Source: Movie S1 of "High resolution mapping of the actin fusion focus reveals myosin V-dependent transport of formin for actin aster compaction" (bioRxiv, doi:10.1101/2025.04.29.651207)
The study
The authors image fission yeast (Schizosaccharomyces pombe) during mating, when two partner cells join and fuse. They map where proteins for polarity, actin, secretion and membrane fusion sit at the contact site, and test what the myosin V motor Myo52 and the formin Fus1 do there.

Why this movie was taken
It is part of the examination of secretory vesicle behaviour at different mating stages. This one shows early mating, the exploratory phase when cells look for a partner; a companion movie shows cells during fusion. Cells were starved of nitrogen and placed on agarose pads. No mutation or drug is mentioned. Single grey channel, one panel: GFP-Ypt3, an extra tagged copy of a Rab11-like GTPase that labels secretory vesicles. Spinning disk microscope, one image every 130 ms, shown in real time; the printed clock runs from 0 to 11050 ms from the start of imaging. No scale bar is given. Yellow arrowheads were added by the authors to follow individual vesicles.

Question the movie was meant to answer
How do GFP-Ypt3 signals behave over seconds in a cell in early mating?

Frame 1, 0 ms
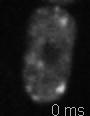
This starved fission yeast cell is in the searching phase of mating, when it must choose where on its surface to grow and signal. In other work, patches of active Cdc42 appear and disappear around the cortex at this stage and stabilize toward a partner (PMC6070293), marking sites of pheromone release and sensing. Secretory vesicles bud from the trans-Golgi carrying Ypt3, myosin V Myo52 hauls them along formin-built actin cables, and the exocyst tethers them to the membrane for fusion. Once partners pair, Fus1 gathers actin into a focus that concentrates delivery of wall-digesting enzymes. Imaging every 130 ms should show whether individual vesicles travel, linger or disappear before that commitment.

For now the cell has no single dominant delivery site. It is short and round-ended, without an obvious mating projection, and GFP-Ypt3 is spread over several places: the strongest accumulation lies at the cortex on one shoulder of a pole, weaker spots share that pole, and another bright body sits slightly inside the opposite end. That opposite end abuts a faintly fluorescent neighbour, a possible partner of unknown mating type. The large bright bodies are probably vesicle clusters or trans-Golgi/endosomal compartments; fainter dots are better candidates for single vesicles. Diffuse signal suggests a cytosolic Ypt3 pool or out-of-focus vesicles, while the central region poor in GFP is probably the nucleus or a vacuole. Motion cannot yet be judged.

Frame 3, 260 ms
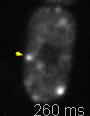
A vesicle carrying GFP-Ypt3 has come into view at the cell's side, near mid-length and away from both poles. The diffuse haze there at 0 ms gives way to a blurred spot by 130 ms and a compact, bright one by 260 ms, while its position near the cortex shifts only slightly. Ypt3 recruitment or vesicle clustering would probably need longer than a quarter of a second, so the likeliest cause is a vesicle moving up or down into the focal plane. Motor transport by Myo52 and free diffusion both remain possible. Fusion is not indicated, since the signal is gaining contrast rather than dispersing.

The strong Ypt3 body on the pole's shoulder stays close to the same place but becomes rounder and brighter, consistent with a compartment or cluster that is held locally and shifting in depth. Fainter cortical spots on the opposite flank of that pole move or fade between images, so the small carriers appear more mobile than the large bodies.

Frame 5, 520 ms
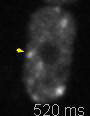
The vesicle at the cell's side pauses, then begins to move lengthwise, away from the pole with the strong Ypt3 body. It barely shifts up to 390 ms. By 520 ms it has moved a short way toward the opposite pole and is dimmer and stretched along its path, as expected if it moved during the exposure, perhaps while also leaving focus. If the cell is about 4 µm wide, that last step is roughly a quarter of a micrometre in 130 ms, or about 2 µm/s. This would suit Myo52 taking hold of an actin cable, but one step could also be diffusion. The vesicle remains visible, so its dimming does not show fusion.

Deeper in, the Ypt3 body beside the dark central region lengthens and gains a faint extension toward the strong pole, possibly a second carrier passing nearby or a change in a trans-Golgi/endosomal compartment. The strong body dims somewhat but holds its place, consistent with local retention.

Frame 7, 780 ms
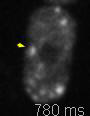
The followed vesicle keeps moving toward the opposite pole but slows sharply. It advances another quarter of a micrometre or so by 650 ms, slanting inward from the cortex, then barely moves by 780 ms while becoming brighter and more compact. Two successive steps in the same direction strengthen the case for Myo52 on an actin cable, though a short diffusive excursion is not excluded. The slowing could mean motor detachment, a cable end, or crowding in the narrow cytoplasm beside the dark central region. Its recovered brightness confirms that the earlier dimming came from motion or focus, not fusion.

The elongated Ypt3 body deeper in now resolves into two faint spots, favouring separate carriers or compartments over one changing shape. At the pole with the strong body, several small Ypt3 spots become distinct within 260 ms, too fast for new vesicle production there; they probably moved into focus. The strong body stays put, so this pole holds a persistent store while small carriers come and go around it.

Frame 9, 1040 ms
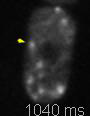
The followed vesicle resumes travel toward the opposite pole, so its slowing at 780 ms was a pause rather than the end of the run. It advances about 0.2 µm by 910 ms, stretched along its path, and somewhat farther by 1040 ms, averaging about 2 µm/s if the cell is 4 µm wide. It keeps close to the cortex as it passes the dark central region. Renewed motion in the same direction makes Myo52 on a lengthwise actin cable more likely than diffusion, and a cable end less likely as the cause of the pause; brief motor release or crowding remains possible. The vesicle dims but is still visible, so fusion is not shown.

Behind it, one of the two deeper Ypt3 spots becomes compact and brighter almost in place, probably by entering focus, as does a spot on the flank nearer the strong pole. The strong body there and a spot at the opposite tip stay put, so directed travel coexists with local retention at both ends.

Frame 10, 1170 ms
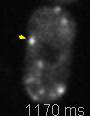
The followed vesicle makes another step toward the opposite pole, a third of a micrometre or more in 130 ms, or roughly 2.5 to 3 µm/s if the cell is 4 µm wide. It is now well beyond mid-length and still hugs the cortex. This third burst in the same direction further favours Myo52 on a lengthwise actin cable over diffusion, which would rarely keep one heading along one track. The vesicle is also compact and much brighter than at 1040 ms, when it trailed a tail. It has probably come back into focus, since its step is as long as the one before and shows no slowing. Nothing indicates tethering at the lateral cortex or fusion.

Near the strong pole, the flank Ypt3 spot dims and stretches inward, suggesting that it is moving or leaving focus. The strong body and the brighter deeper spot hold their places, so this run is not part of a general drift of the cytoplasm.

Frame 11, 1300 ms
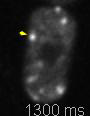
The followed vesicle keeps running toward the opposite pole, covering another third of a micrometre along the cortex, about 2.5 to 3 µm/s if the cell is 4 µm wide. Successive steps of similar length and heading look like sustained transport, most simply Myo52 on a lengthwise actin cable, although neither motor nor cable is labelled. The speed is about twice the 1.2 µm/s reported for Myo52-dependent exocyst dots in fission yeast (PMC3386988), but close to the 3 µm/s of vesicles driven by myosin V in budding yeast (PMC9671497). The vesicle stays bright and compact and shows no sign of tethering or fusion on the lateral cortex.

The two Ypt3 spots at the destination pole sharpen almost in place, probably by entering focus. Near the strong pole, the flank spot is brighter and still elongated inward, so it did not leave focus and may be a tubular compartment or two close carriers. The strong body holds its position while the deeper spot dims.

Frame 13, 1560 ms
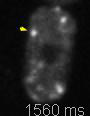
The followed vesicle is still travelling toward the opposite pole but has slowed without stopping. It covers about 0.15 µm by 1430 ms and 0.2 to 0.25 µm more by 1560 ms, or roughly 1 to 2 µm/s if the cell is 4 µm wide, compared with 2.5 to 3 µm/s just before. It stays bright and compact and follows the curve of the cell side. A run that changes speed but keeps its heading still fits Myo52 on a cortical actin cable. The slowing could reflect crowding, brief motor release or a track tilted in depth, and there is no sign of tethering or fusion.

Near the strong pole, the elongated flank spot breaks into a loose chain of faint spots leading toward the deeper one. This favours several close carriers over a single tubule, though a fragmenting or tilting compartment is possible. The strong body lengthens in place, probably a cluster rearranging. At the destination pole, the tip spot dims while its brighter neighbour persists; a focus change could explain that as well as vesicle loss.

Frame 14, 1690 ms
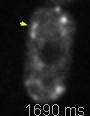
The followed Ypt3 signal separates into two dimmer spots joined by a faint bridge along the cortex. The leading spot lies about 0.6 µm nearer the destination pole than the single spot at 1560 ms, and the trailing one slightly behind that position. The most likely explanation is two carriers that had been too close to resolve, or one carrier stretching and dividing. My earlier notes may therefore have followed a pair or small cluster, not one vesicle. Alternatively, one vesicle paused and then jumped within the exposure, but that would need nearly 6 µm/s and a slight step back first. Even the leading spot's advance implies 4 to 5 µm/s if the cell is 4 µm wide, so stretching or a fast run by Myo52 are both still guesses. Dimming by sharing signal does not indicate fusion.

At the destination pole, the tip spot brightens again in place, so its dimming at 1560 ms was probably focus, not vesicle loss. Near the strong pole, the chain regroups into a faint arc, consistent with mobile small carriers or a changing tubule, while the strong body stays.

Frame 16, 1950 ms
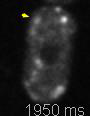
The two Ypt3 signals on the cortex are now separate carriers, with the leader drawing ahead before both advance together. The bridge between them is gone by 1820 ms, and their spacing grows from about 0.8 µm at 1690 ms to 1.0 µm, which rules out one vesicle blurred by a jump. The leader gains about 0.3 µm by 1820 ms while the trailing carrier barely moves; by 1950 ms each has moved about 0.2 µm forward, so their spacing holds. The leader's average, near 2 µm/s if the cell is 4 µm wide, fits Myo52 on a cortical cable. It reaches the destination pole's shoulder, across from the bright spot already there. The trailing carrier fades at 1950 ms; losing focus or fusing could both do this. Whether they began as a pair or one divided stays open.

At the destination pole, the shoulder spot persists and is now the cell's brightest. Toward the other end, the deeper spot sharpens and the faint arc becomes a lengthwise chain, so small carriers there keep rearranging. The strong body, held at the cortex, lengthens along it and dims.

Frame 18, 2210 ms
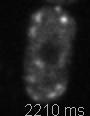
The two carriers approach the destination pole in a hesitant, stop-and-go way. The leader stays nearly in place at 2080 ms, on the pole's shoulder, then steps about 0.25 µm farther by 2210 ms while growing brighter and somewhat elongated. The trailing carrier reappears at 2080 ms almost where it faded, so its dimming at 1950 ms was probably focus loss, not fusion, and it makes a similar poleward step by 2210 ms. Both steps correspond to about 2 µm/s if the cell is 4 µm wide, and the carriers stay about 1.2 to 1.3 µm apart, so both could be engaged on the same cable or on neighbouring ones. The leader's slowing could reflect a cable end, exocyst capture or another pause. Its signal persists, so fusion is not shown, even though the authors' arrowhead stops here.

At the original strong pole, the large Ypt3 body resolves into two parts along the cortex, supporting a cluster of vesicles or compartments over one organelle. On the opposite flank the chain condenses into a single spot near the cortex, perhaps carriers converging. The brightest spot at the destination pole stays put, so Ypt3 membranes remain held at both ends.

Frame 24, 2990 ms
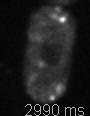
The two cortical carriers near the destination pole have disappeared from view, but their loss is not clear evidence of secretion. At 2340 ms they form one streak along the cortex, the leader's signal slipping back about 0.3 µm toward the trailing carrier. The trailing signal is gone by 2470 ms and the leader's dissolves into haze by 2600 ms, after roughly half a second at the shoulder. In budding yeast, vesicles stay tethered for about five seconds before fusing (PMC9671497), so moving out of focus is likelier; fusion or release of Ypt3 from the membrane remains possible. The slip back weakens firm capture by exocyst.

The brightest spot at the destination pole holds its place, and by 2990 ms a fainter carrier appears beside it, origin unseen. At the original strong pole, the shoulder part of the cluster persists while the part nearer the tip dims, then a compact spot emerges there at the cortex from 2730 ms. Either the same carrier returned to focus or another arrived.

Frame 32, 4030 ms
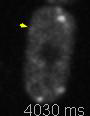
Single Ypt3 carriers come and go at both poles within a few hundred milliseconds, while the larger stores stay in place. At the original strong pole, the compact tip spot persists to 3120 ms, weakens at 3250 ms and leaves only a faint smear by 3380 ms. By 3510 ms a spot appears about 0.9 µm farther around the cortex, slides about 0.3 µm more by 3640 ms, then brightens and stays. One carrier could have run around the tip at about 3 µm/s, but the link is not resolved, and a second vesicle could have entered focus. Neither fusion nor tethering is established. The shoulder cluster there dims and changes shape without leaving.

At the destination pole, the faint carrier beside the brightest spot draws closer and is no longer separate by 3380 ms, so it may have joined that cluster or left focus. The cluster broadens and its peak dims, with no lasting net gain of Ypt3 evident.

A very faint carrier, now marked by the authors, shifts tipward from 3640 ms along the flank that the first pair used, at about 2 µm/s if the cell is 4 µm wide. This is compatible with Myo52 transport, though it is barely above background.

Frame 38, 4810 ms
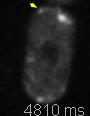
The marked carrier travels around the cortex from the flank to near the tip of the destination pole, then slows. It covers about 1.8 µm in 780 ms, averaging roughly 3 µm/s up to 4550 ms if the cell is 4 µm wide, and 1 µm/s or less after. This is a second poleward run along the same flank as the first, again fitting Myo52 on a cortical cable, so this side of the cell probably keeps a cable or bundle leading to this pole. The carrier stops well short of the bright shoulder cluster; cable end, tethering or another pause remain possible.

That cluster brightens and extends along the cortex away from the tip from 4420 ms, without the marked carrier's help. Its summed signal is about half again that of 4030 ms, so other carriers may have joined it, although a focus change could contribute.

At the original strong pole, the shoulder cluster nearly vanishes between 4550 and 4810 ms, so I overstated its permanence; dispersal and focus loss are both possible. The neighbouring tip spot has now held for 1.3 s, making local retention likelier but not proving tethering.

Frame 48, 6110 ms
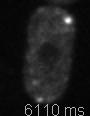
The Ypt3 store on the destination pole's shoulder gathers into one compact, very bright body and in doing so shifts about 0.7 µm along the cortex, away from the tip. It has two lobes at 5070 ms, shortens by 5460 ms and is nearly round from 5720 ms, centred where the cluster's outer end had been. Vesicles regrouping at that end are more likely than flicker, though a compartment turning in depth could look similar. The store's summed signal rises modestly to about 5300 ms and then falls by about a fifth while its peak stays high, so the compact brightness reflects concentration more than gain of Ypt3.

The marked carrier's slowing was another pause: it advances about 0.3 µm by 5070 ms. By 5200 ms it can no longer be told from the small Ypt3 spot that has sat at this tip since the start, beside the store. Both are gone by 5460 ms; joining the store, leaving focus or fusing all remain possible.

At the original strong pole, the tip spot has now held for 2.6 s, strengthening local retention, as by exocyst tethering. The shoulder cluster has not returned, so brief focus loss explains it less well. Two carriers appear subapically by 5460 ms; the deeper one lingers, while the cortical one fades.

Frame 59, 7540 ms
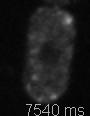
The Ypt3 store on the destination pole's shoulder weakens and loosens without leaving. It stays fairly bright to 6890 ms, is broad and two-lobed at 7020 ms, and by 7540 ms has lost roughly a third of its signal, with haze reaching inward, though it is still the brightest body in the cell. Vesicles dispersing from a cluster would explain this; tilting out of focus or some fusion could contribute. The tight gathering I described at 6110 ms was therefore temporary.

At the original strong pole, the tip spot holds for about 3.1 s, drops by 6760 ms, partly recovers at 7020 ms and is a faint remnant by 7280 ms. A single tethered vesicle fusing should not recover, so small focus changes or several vesicles sharing the site fit better. Another Ypt3 spot is bright by 7280 ms about 1.2 µm around the cortex. Faint signal lay there at 7020 ms while the tip spot was still visible, so a separate carrier is likelier than relocation.

The deeper subapical carrier drifts about 0.5 µm away from this pole, mostly after 7020 ms, too slowly to match the earlier runs, while a streak emerges at the nearby flank cortex.

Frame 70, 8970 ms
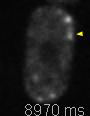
A Ypt3 carrier leaves the store on the destination pole's shoulder and travels along the cortex toward mid-cell, so this pole is not only an endpoint for traffic. The store becomes two-lobed by 8320 ms, and the second signal, marked by the authors, draws away to about 1.4 µm by 8970 ms, trailing a tail. The separation grows at about 1.5 µm/s on average if the cell is 4 µm wide, in steps that alternate between about 0.1 and 0.3 µm, so near-pauses punctuate movement as fast as the earlier poleward runs. Myo52 could be following an actin cable of opposite polarity on this flank, or one leading to another cortical site; release and diffusion remain possible. Whether it had been held in the store or was only passing it is unclear.

The remaining store is compact again and regains part of its brightness, so focus or regrouping contributed to its loosening.

At the original strong pole, the tip spot regains contrast by 8060 ms and persists beside its neighbour, further weakening fusion as the cause of its dimming, although replacement by another vesicle is possible. The deeper carrier's drift has stopped, while the flank streak briefly condenses, then fades.

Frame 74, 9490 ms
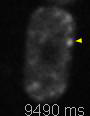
The marked Ypt3 carrier keeps travelling along the cortex away from the destination pole, strengthening the case for directed transport over diffusion. It covers about 0.6 µm in 520 ms, near 1.2 µm/s if the cell is 4 µm wide, nearly pausing at 9230 ms before continuing the same way. A Myo52 run interrupted by brief release or crowding would fit; the track's polarity is unknown. The carrier stays bright, with no sign of fusion.

Its apparent tail resolves into a fainter Ypt3 spot that stays behind, probably a second carrier. The store on the shoulder dims, stretches by 9360 ms and is loose with inward haze by 9490 ms. Vesicles dispersing or a focus change could explain this, since both cortical spots at the original pole also fade.

The deeper carrier there moves about 0.6 µm back toward that pole, mostly after 9230 ms, and broadens toward the flank. Its faster return, at 1.5–2 µm/s, is compatible with motor transport, unlike its earlier slow drift.

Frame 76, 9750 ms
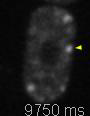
The marked Ypt3 carrier speeds up along the cortex as it heads from the destination pole toward mid-cell. It covers about 0.25 µm by 9620 ms and another 0.35 µm by 9750 ms, roughly 2 then 2.5 µm/s if the cell is 4 µm wide, which matches the earlier poleward runs. Renewed Myo52 transport on a cable would fit, and diffusion is now less likely. The carrier stays compact, with no sign of fusion, while the faint spot left behind fades.

The store it left is compact and brighter again by 9750 ms and has barely moved, so the loosening I described at 9490 ms was largely temporary, perhaps a focus change.

At the original pole, the deeper carrier shifts about 0.4 µm toward the flank cortex and condenses into a bright, round spot. This could be arrival at a docking site or two carriers clustering; tethering needs a longer stay. Across that pole, one cortical spot sharpens in place while its neighbour nearer the tip fades, with focus loss or fusion both possible.

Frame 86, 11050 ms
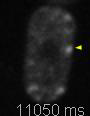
The marked Ypt3 carrier's run ends at the lateral cortex near mid-cell. It creeps about 0.2 µm farther from the destination pole by 10,010 ms, stays within about 0.1 µm until 10,790 ms, then slips back about 0.3 µm toward that pole by 11,050 ms. This halt of roughly 0.8 s is its longest, so a weak cortical tether or motor release beside a cable are both plausible; the slip back argues against firm capture. It remains visible, so fusion is not shown.

At the original pole, the flank spot stays round until about 10,400 ms, then stretches inward into a two-part arc by 10,660 ms. This favours loosely clustered carriers over stable docking. Across that pole, a second carrier appears tipward of the cortical spot at 10,400 ms. The two signals form a streak, then a brighter compact spot by 11,050 ms, consistent with convergence. The destination store dims but stays.

Over 11 s, fast cortical runs both reach and leave the destination pole, though none is seen to cross from one pole to the other. That pole's store dominated for a few seconds and then weakened, so no delivery site stays dominant, as expected before commitment to a partner. In other work an exploring polarity patch lasts about a minute (PMC6070293), so this movie is too short to show a patch move.

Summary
In a starved fission yeast cell searching for a partner, secretory membranes carrying Ypt3 supply several cortical sites. From other work, Myo52 hauls such vesicles along actin cables and exocyst tethers them; none of these is labelled here. Assuming a 4 µm wide cell, carriers ran along the cortex at roughly 1–3 µm/s, with pauses. The first was followed from 260 ms, resolved into two carriers by 1690–1950 ms, and its leader reached the destination pole's shoulder by 1950–2210 ms. A second, faint carrier used the same flank and rounded that pole (3640–5070 ms). A third left the shoulder store on the other flank from 8320 ms, headed toward mid-cell, halted at the lateral cortex from about 10,010 ms and finally slipped back. The destination store persisted, lying at a pole that abuts a neighbouring cell; its signal roughly tripled by about 5200 ms, then it compacted, shifted 0.7 µm along the cortex and weakened. At the original pole, the shoulder cluster nearly vanished by 4810 ms, a tip spot lasted about 3.1 s, dimmed and recovered, and other signals later appeared. No fusion was demonstrated.

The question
Partly answered. Over seconds, GFP-Ypt3 signals show two behaviours: small carriers make fast, largely directed cortical runs interrupted by pauses, while brighter clusters linger near both poles and change shape. Directed runs are clearest at 1040–1950 ms and 8320–9750 ms; the faint run at 3640–4810 ms is weaker evidence. Local retention is clearest in the destination store throughout and the original pole's tip spot from 3510 to about 6630 ms. One store held most of the spot signal at about 3400–6000 ms, but not lastingly; in the companion fusion-stage movie a single tip focus dominates throughout. The fastest runs exceed the 1.2 µm/s reported for Myo52-dependent exocyst dots (PMC3386988), but the scale is assumed; starved cells in a companion movie are about 3.5 µm wide, which would lower these speeds by roughly an eighth. The movie cannot identify Myo52 or actin as the cause, or separate fusion from focus loss in this single plane.

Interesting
1. Both poleward runs use one flank, and the run away from the same pole uses the other (520–2210, 3640–4810 and 8320–10,010 ms). Cables of different polarity on the two sides could let a searching cell redistribute secretion. The movement is fairly certain, its mechanism not, and three runs are few. Image Ypt3 with LifeAct and Myo52, and repeat without Myo52 or with latrunculin A.

2. One travelling signal becomes two carriers (1560–1820 ms), which later step forward in parallel (2080–2210 ms). Vesicles may travel in clusters along one cable, or a compartment may divide. Separation is well supported, its cause open. Higher-resolution imaging and correlative electron microscopy could distinguish these.

3. The brightest accumulation switches from the original pole to the destination pole's shoulder by about 1700 ms, peaks there around 5200–6100 ms, then weakens. Vesicle stores may compete or follow shifting polarity patches, perhaps biased by the neighbouring cell. Confidence is low, since focus contributes and 11 s is short beside patch lifetimes of about a minute (PMC6070293). Fast volumetric imaging with an active Cdc42 reporter and exocyst over minutes would test this.

